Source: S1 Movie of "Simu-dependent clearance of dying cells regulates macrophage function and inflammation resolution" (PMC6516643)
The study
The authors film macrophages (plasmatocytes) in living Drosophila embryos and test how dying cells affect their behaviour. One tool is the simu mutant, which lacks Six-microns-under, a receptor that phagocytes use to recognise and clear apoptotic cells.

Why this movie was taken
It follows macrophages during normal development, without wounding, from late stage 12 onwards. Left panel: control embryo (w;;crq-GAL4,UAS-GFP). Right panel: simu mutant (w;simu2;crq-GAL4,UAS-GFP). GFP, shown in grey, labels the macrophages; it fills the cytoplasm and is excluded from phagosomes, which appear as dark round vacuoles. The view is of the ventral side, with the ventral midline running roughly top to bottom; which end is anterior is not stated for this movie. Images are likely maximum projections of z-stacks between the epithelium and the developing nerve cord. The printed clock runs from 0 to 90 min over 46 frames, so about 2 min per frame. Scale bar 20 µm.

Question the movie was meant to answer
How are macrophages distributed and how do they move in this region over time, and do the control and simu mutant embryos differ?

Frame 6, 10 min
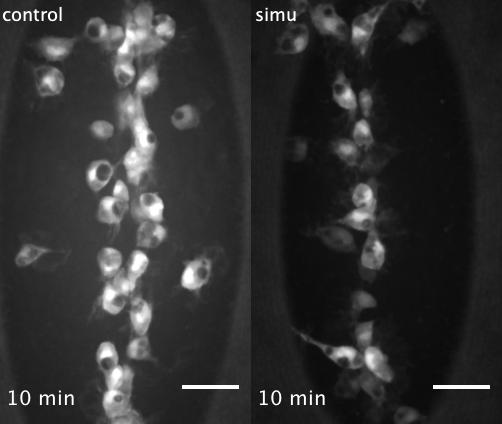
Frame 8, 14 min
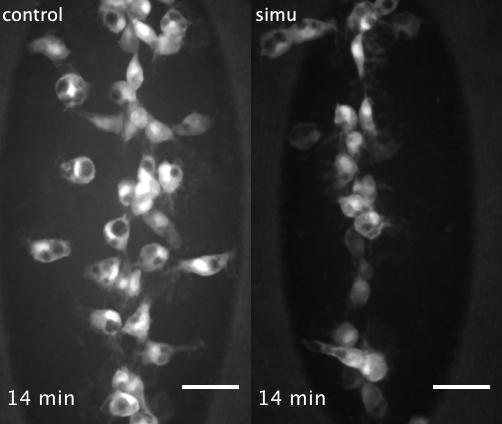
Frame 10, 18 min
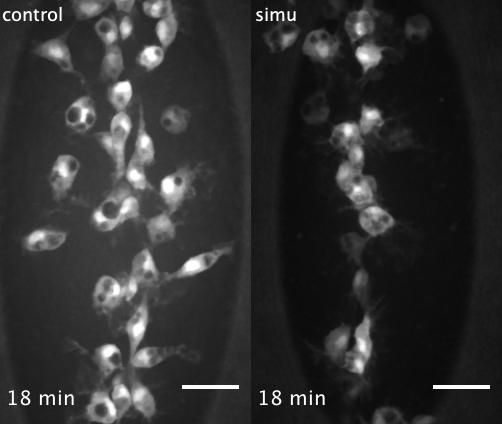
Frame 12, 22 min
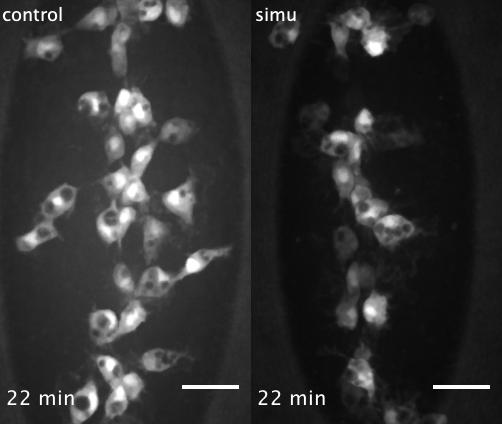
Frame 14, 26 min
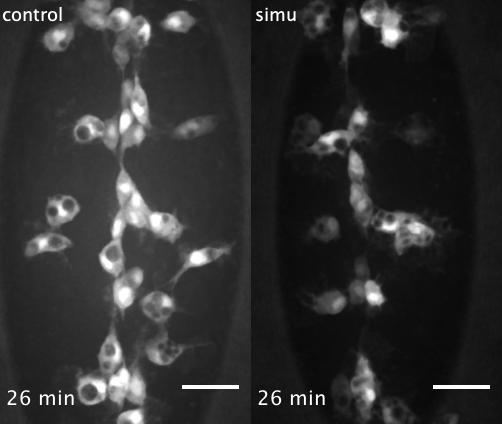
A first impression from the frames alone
A fixed oval void exists in the control midline almost from the start, before dispersal. The notes stress the oval gap from 44 to 70 min, but the close-ups already show the file split into two strands around an oval opening near the same place at 2-6 min. It is again bordered by cells or thin processes around 20-26, 44, 50-52, 60 and 66-70 min. The bordering cells change while the place stays. Inference: macrophages probably meet a segmentally repeated structure such as an attachment between epidermis and nerve cord, or the mouth of a dorsoventral channel through the cord. Established: repeated dorsoventral channels at the nerve cord midline are known macrophage routes. An obstacle present before dispersal could split the file and set the levels where cells leave.

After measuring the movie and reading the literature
Macrophages rarely sit at repeated midline spots
In one control fly embryo, macrophages lined up along the belly midline left the same small spots mostly empty, about 34 µm apart, from the first minutes of filming; similar spacing appears in a few other embryos, and the cause was not tested.

What cannot be settled comes first. This film has no tissue marker and no depth information, and I did not track single cells round the spot. Its cause is therefore inferred.

Before macrophages spread over the fly's belly they queue between skin and nerve cord. In the one control embryo filmed, the queue has a real hole. Allowing for slow drift, the spot is empty in 36 of 46 frames, while a reference spot nearby is empty in none. It is visible from the first minutes and survives changes of threshold.

The hole belongs to a series of four minima about 34 µm apart, which random block shifts matched in 0 of 2000 runs. Early on, 3 of 3 measured voids show cells on both sides and few in the middle; later, 2 of 3 do. Other embryos agree in part. S3 control and simu, and the left half of the S4 control midline, repeat the spacing, and S3 control shows a two-strand slit at two places chosen by eye. Stage 15 S8 is inconclusive.

Several measurements limit the claim. Cells flank the spot on both sides in only 17 of 46 frames. Its neighbours are shallow and often covered, cells partly cover the spot itself at 66-74 min, and the simu file shows no clear split. The spot drifts by about 5 µm. Individual spacings in S3 vary widely. It is a place rarely occupied, not a pillar.

A repeated tissue feature is the best reading. Published electron microscopy shows cord and epithelium touching, though at stage 15. In the paper's Fig 1c'', by eye, macrophages sit in the openings of the neuronal ladder and gaps fall near its junctions. This makes a channel mouth less likely, since macrophages enter channels. Attraction to segmental heaps of dying cells is a serious rival or partner: macrophage and caspase signals co-vary in S3, but that does not readily explain a slit between strands.

The idea that voids set exits is only half met. All 16 lateral peaks in the two embryos lie 6-16 µm above a midline minimum, not level with it. Segmented lateral migration is already published, as are segmentally spaced cord channels.

The passages read in the source paper do not describe the holes, although Fig 1c shows clumps. S1 Fig, which belongs to this experiment, was left unopened at the call limit, and the key 2010 study could not be read. What remains new is modest: a persistent, straddled midline minimum in one control embryo, with partial support elsewhere.

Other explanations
1) Macrophages held elsewhere by segmental heaps of dying cells: about 30%, may coexist. For: in S3 red and GC3ai profiles correlate (0.50-0.72 control, 0.49-0.67 simu), inflated by debris already eaten. Against: does not readily give a central slit between two strands. The decisive test, apoptosis-null embryos at this stage, is not in these movies; S8 H99 is stage 15 and gave weak periodicity (r 0.16; simu;H99 0.10), but so did its control (0.40), so inconclusive. 2) Mouth of a dorsoventral channel: 15-20%. For: segmentally spaced channels are published. Against: macrophages enter channels, and by eye in Fig 1c'' they gather in the openings, not the gaps (inference). No z-data to decide. 3) Repulsion and chance spacing alone: under 5%; 0 of 2000 block shifts matched, though that null does not simulate repulsion. 4) Artefact: under 5%; robust to threshold, and neighbouring spots are filled, but cells leaving the projected slab cannot be excluded.

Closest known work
NEAREST: PMC5714436 (opened by keyword): same stage and route, reports Col IV in 'segmentally spaced dorsoventral channels' of the cord when macrophages line the midline, and cord-epithelium contact by TEM. Left as new: a time-persistent midline minimum in macrophage occupancy, straddled by the file. PMC5695906 (opened by keyword): 'segmented and highly directional' lateral migration at stage 13, and need for cord-epithelium separation; so segmental exits are already known. PMC7428013 (opened by keyword): macrophages in 'midline pores' through the cord. PMC4398973 (opened by keyword): even spacing by contact repulsion in a thin cavity; cell-cell rather than tissue cause. PMC2830251 (opened by keyword): single file at stage 13, then lateral migration. PMC10390342 (opened by keyword): cord condensation, Col IV. Evans et al. 2010 (macrophage migration and nerve cord interdependence; recalled as the paper's ref 9) was not found by search and not read; it could already contain this.

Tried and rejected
Rigidly fixed spot: rejected (about 5 µm drift). Equal voids all along the file: rejected (neighbours shallow, often covered). Persistent oval rim: rejected (both flanks in 17 of 46 frames). Clear split in simu: not supported; its autocorrelation is weak (85 px r 0.28, 171 px r 0.61). Chance block-shift and threshold explanations: rejected. Stage 15 S8 as an apoptosis-null test: inconclusive. Not run: tracking of cells round the spot, z-stacks, segment-marker alignment, transverse profiles at the other S3 minima, S10.

